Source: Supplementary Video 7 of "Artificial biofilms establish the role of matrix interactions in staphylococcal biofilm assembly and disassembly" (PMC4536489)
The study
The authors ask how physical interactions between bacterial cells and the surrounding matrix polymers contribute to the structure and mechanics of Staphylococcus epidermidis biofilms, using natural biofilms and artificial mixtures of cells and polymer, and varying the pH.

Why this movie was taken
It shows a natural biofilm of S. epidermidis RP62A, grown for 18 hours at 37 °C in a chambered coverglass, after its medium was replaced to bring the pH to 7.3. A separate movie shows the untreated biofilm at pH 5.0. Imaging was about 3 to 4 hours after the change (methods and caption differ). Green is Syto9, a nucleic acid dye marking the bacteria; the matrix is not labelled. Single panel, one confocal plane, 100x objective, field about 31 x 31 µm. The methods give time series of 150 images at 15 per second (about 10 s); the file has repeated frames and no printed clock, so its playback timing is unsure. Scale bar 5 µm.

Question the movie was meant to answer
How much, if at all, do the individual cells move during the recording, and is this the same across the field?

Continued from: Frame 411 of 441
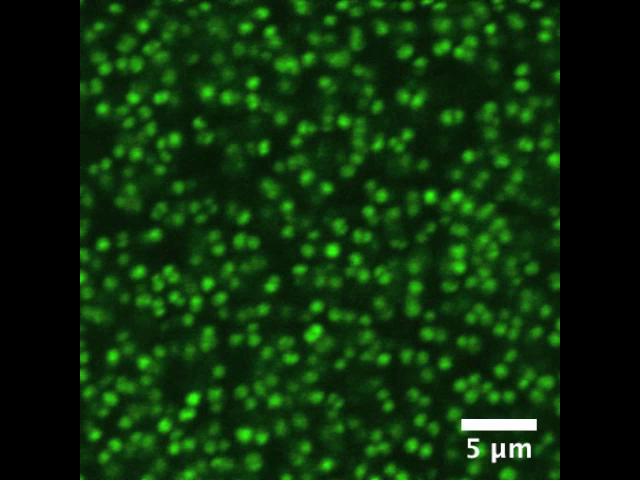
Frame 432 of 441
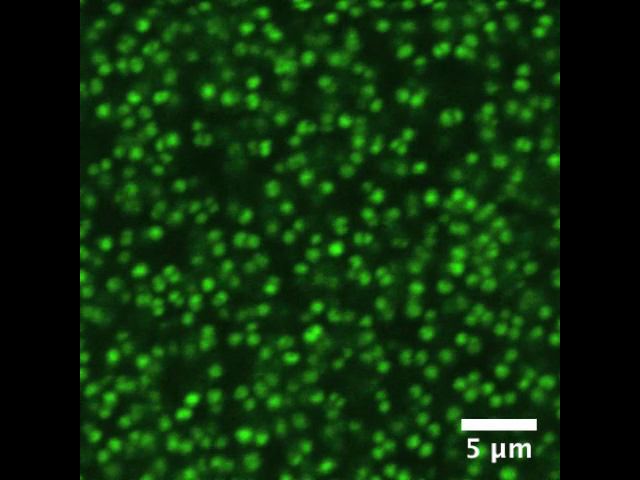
At pH 7.3 attached cocci still tip in and out of the optical section at nearly fixed sites, so the matrix goes on limiting travel more than rotation. Right of and below the centre, the pair that had opened earlier closes early to a single round coccus, which then stays there. Opening and closing at one site supports reversible tipping end-on, although one cell could simply have sunk. A little above it, an elongated pair shifts about 0.3–0.4 µm and becomes rounder and brighter, as a tilting pair might. Just left of centre, a cell reappears late at a slant beside the companion it had been lost from, so tilting now fits that pair better than separation.

The bright central cell shifts only 0.2–0.3 µm, mainly late, while a dim pair just below it blurs. The doublet below the centre has stayed fixed for probably 9.7 s, when a planktonic cell would be expected to wander about 2 µm. Firm anchoring therefore lasts beside mobile neighbours, with no clear escape.

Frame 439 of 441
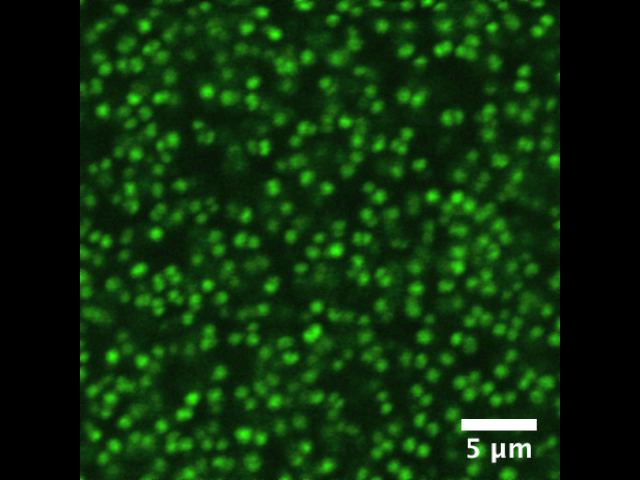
At pH 7.3 the cocci make only short excursions while their neighbourhoods hold, as expected for cells caged in a yielding matrix. The interval is probably 0.2 s, when planktonic cells move about 0.3 µm. A few cells match that: one in the lower left, one right of and below centre, and one at the upper left each shift about 0.3–0.4 µm, in differing directions, while about six in ten of the cells followed move less than 0.1 µm.

The pair right of centre that had become rounder flattens again early and stays flattened at nearly the same site, supporting reversible rocking. The round coccus below it stays round as it shifts about 0.3 µm. At the left edge a coccus gains a neighbour, either a partner tipping into view or a cell entering the plane.

The doublet below the centre has stayed within about 0.06 µm for probably 9.9 s. Across the recording, then, cell movement is widespread but uneven: firm anchoring sits beside slack patches, where cells move almost freely for a moment and then stay caged. No clear escape is seen, although cells lost from the plane could have travelled farther.

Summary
*S. epidermidis* lacks flagella, so its cocci act as passive tracers, shaken by heat and held by a secreted polymer network. In RP62A, other work shows this network to be built largely on PIA, whose positive charge falls as pH rises. At pH 7.3 the network restrains cells without freezing them. From frame 121 to 439, probably 9.9 s, most cocci kept the same neighbours, although planktonic cells in the same study would be expected to wander about 2 µm. The doublet below the centre stayed within about 0.06 µm throughout. Elsewhere, cells and pairs made excursions of 0.2–0.7 µm in differing directions, which argues against flow or drift. The most mobile tenth moved almost as fast as planktonic cells between successive images, but fell behind within half a second, as in a cage. One coccus left of centre moved away by frame 319 and came back by 339. Several pairs, and one small cluster near the centre (frames 239–283), appeared to turn or tip through the focal plane near fixed sites. Cells faded and appeared throughout, without obvious overall loosening, growth or dispersal. The matrix therefore seems patchy, with tight anchoring beside slack sites.

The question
Individual cells do move, but unequally. Of 274 cells followed for at least 4 s, the typical spread about the mean position was 0.08 µm; about two thirds stayed under 0.1 µm and about a tenth exceeded 0.2 µm. The mobile cells are not scattered at random: neighbours tend to be similarly mobile, with slack patches just left of centre, below and right of centre, and near the left edge and lower left corner (frames 121, 141, 224, 283 and 439). No simple left–right difference holds. In the study's untreated pH 5.0 movie, cells lie closer together and 99% stay under 0.1 µm, so the pH 7.3 biofilm is more mobile. With one recording of each, and different packing, this comparison cannot prove the cause. Cells lost from the plane may have travelled farther, and timing rests on the stated 15 images per second.

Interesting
1. Attached cells rotate while their sites persist, notably the pair above and right of centre (frames 239–339) and the central cluster, whose doublet and companion stayed about 1 µm apart through a turn of over 40° (frames 251–283). They may be held at few points, leaving orientation free. I am moderately confident, since neighbours changing depth could look alike. Fast volumetric imaging with a cell-wall label would test this.

2. Mobile neighbours shift together while cells farther off do not (frames 153, 166, 181, 224, 411). Their directions agree strongly within about 1.3 µm, as attached pairs should, weakly out to 2–3 µm, and hardly at all beyond. Shared soft polymer or coupling through fluid could cause the longer reach. My confidence is moderate. Repeating the measurement before and after PIA digestion with dispersin B would help.

3. The number of neighbours around a cell did not predict how far it moved, although some slack patches border dark, cell-poor gaps. Local polymer, more than crowding, may therefore set mobility. This is tentative, since only one plane was counted. Tracking each cell in depth with PIA and extracellular DNA labelled would test it.

